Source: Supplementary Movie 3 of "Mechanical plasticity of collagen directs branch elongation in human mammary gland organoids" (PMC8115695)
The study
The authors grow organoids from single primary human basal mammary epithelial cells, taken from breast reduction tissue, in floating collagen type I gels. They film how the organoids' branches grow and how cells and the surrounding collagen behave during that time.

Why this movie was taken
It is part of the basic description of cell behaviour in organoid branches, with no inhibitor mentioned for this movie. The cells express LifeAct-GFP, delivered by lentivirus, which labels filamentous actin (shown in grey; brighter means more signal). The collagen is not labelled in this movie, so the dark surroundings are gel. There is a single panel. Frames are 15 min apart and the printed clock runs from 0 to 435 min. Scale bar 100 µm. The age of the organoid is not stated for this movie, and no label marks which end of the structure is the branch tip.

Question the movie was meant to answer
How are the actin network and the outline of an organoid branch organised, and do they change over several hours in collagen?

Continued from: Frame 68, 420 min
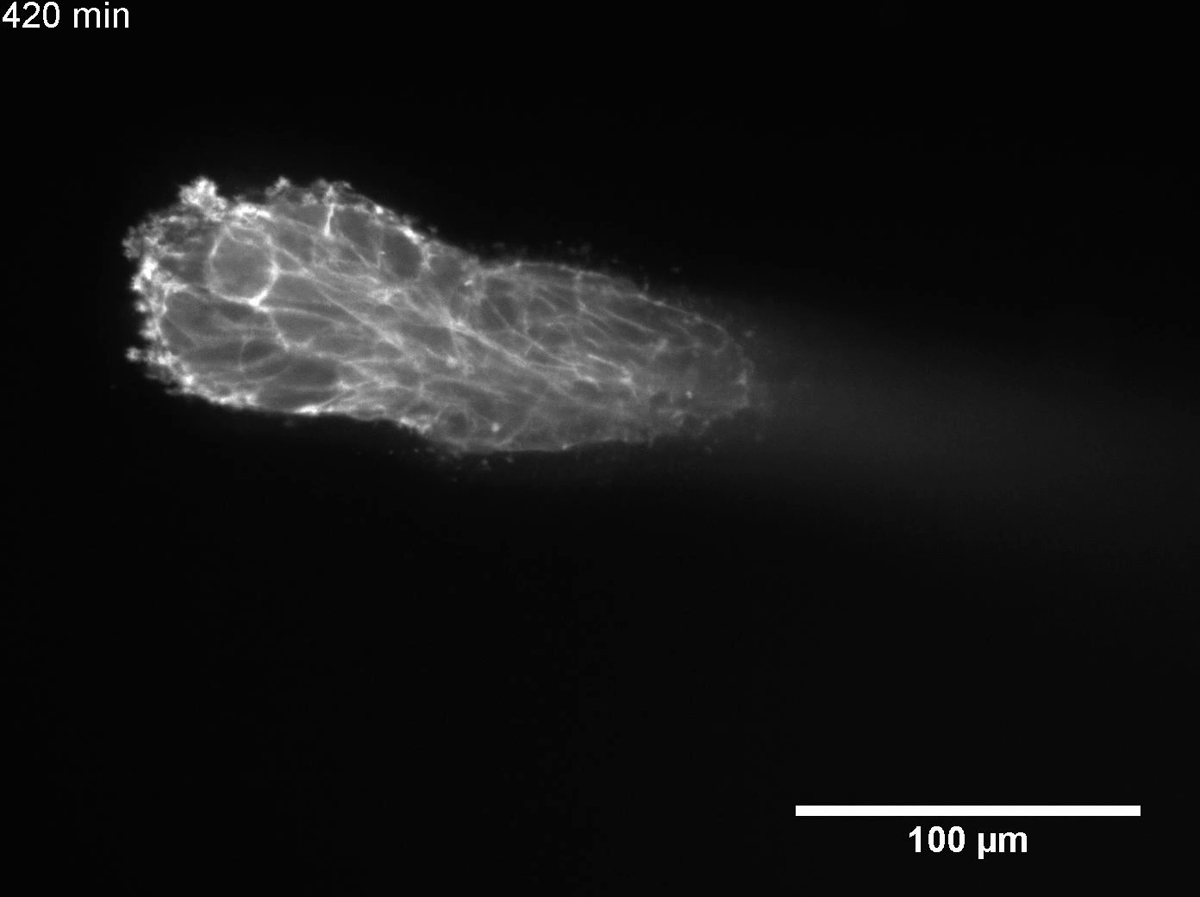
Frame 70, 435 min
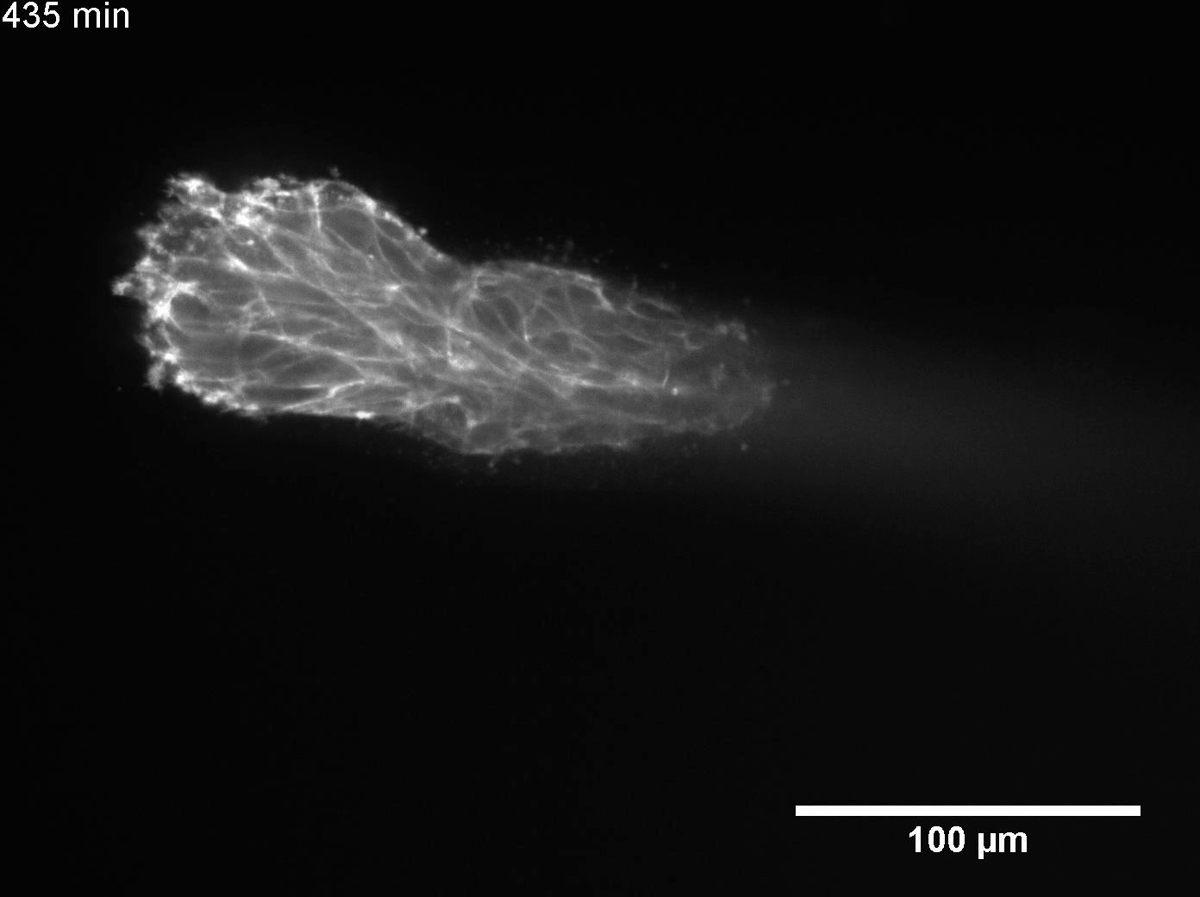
The second rounded cell loses its circular outline within 15 min, and elongated boundaries angled along the branch now cross its place. It may have divided or respread, but no furrow or clear daughter pair is visible. The surrounding mesh also changes, so a focal shift could have hidden it; mitosis stays possible for both rounded cells, unproven for either.

At the tip, cells gather actin into a bright central cluster and a spike reaching about 3–4 µm farther. The actin mesh in the core of the head and in the body stays in place, so this is local protrusion, not drift of the branch. Its flanks behave differently: the upper flank of the head moves about 4 µm outward and tipward, while the lower corner withdraws about 6 µm. The tip thus protrudes and retracts at once without net tissue flow. Flank bulges flatten and the upper waist deepens to about 10 µm, because the flank ahead of it bulges and the flank behind does not. The rear appears slightly longer, which may be focus or a small relaxation.

Over seven hours, actin and outline are thus continually remodelled while the tissue stays cohesive: it flows into its tip for about four hours, then stalls, while protrusions and junctions keep turning over.

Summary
The basal mammary cells work as a cohesive collective. LifeAct-GFP outlines them as a junctional mesh, while cells bordering the gel form an actin-rich, spiky edge that probably grips collagen. From 0 to 60 min the forked tip advances unevenly, at first mostly by protrusion of its own cells. From about 45 to 255 min the actin mesh of the whole visible body flows tipward, mostly at 2–5 µm per 15 min, while specks at the rear hardly move along the axis. The notch fills into a blunt front by 180 min and a rounded head by 240. The flow then slows and stops by about 315 min, and the front stalls, although rear tissue keeps closing up on it. By 435 min the head is roughly 65–70 µm wide, broader than the tissue behind it, whereas at 0 min the tip was the narrow end. The leading edge ends about 60 µm ahead, with most gain before 240 min. Throughout, front actin bands assemble and disperse, spikes extend and collapse, and internal boundaries rearrange. Two cells near the tip transiently round up (345 and 405–420 min). No cell visibly leaves the group.

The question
The movie answers most of it. It shows the organisation well: a continuous actin mesh between packed cells, many elongated along the branch, and a dense, spiky actin border where they meet collagen, especially at the tip (0, 240, 435 min). Both actin and outline clearly change: the fork at 0 min becomes a broad front by 120–180 and a wide head by 240–435, while actin patches turn over within tens of minutes. Mesh flow against nearly stationary rear specks until 300 min shows that the advance is tissue movement rather than drift. True elongation is not measurable, because the visible rear edge also moves about 40 µm tipward and the base lies out of focus. One plane cannot follow individual cells, and unlabelled collagen leaves grip and force inferred.

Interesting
First, the branch reverses its taper: a narrow tip becomes the widest part. Between 180 and 240 min the body mesh moves about 14–16 µm tipward but the front only 7–10, and the head widens as the flow later stops. This fits cells jamming behind a slowly invading tip, as described for other human mammary organoid branches, where the tip thickens before cells reverse direction (PMC10903482). I am confident of the flow and widening in this plane, moderately so of jamming; only a slip of a few µm rearward is seen here. Longer filming with nuclear tracking in 3D and labelled collagen would show whether a full reversal follows.

Second, two cells near the tip become nearly circular, about 21 µm across, and lose that shape within 15–30 min. They lie about 16 µm apart while the surrounding mesh shifts only 1–2 µm, so they are probably different cells. This suggests division inside a moving collective, with moderate confidence; I saw no furrow. A histone reporter with z-stacks would test it.

Third, the upper waist does not move forward with the mesh between 180 and 300 min; it changes depth (about 4–10 µm) and ends up farther behind the tip. Cells thus seem to pass through a local constriction. Compacted collagen around the branch could hold it, or cortical contraction, since dense actin lines it at 255 and 360 min. Confidence is low to moderate, since swing and bulging cells also reshape the flank. Imaging labelled collagen with myosin light chain, then ablating one or the other, would separate these.

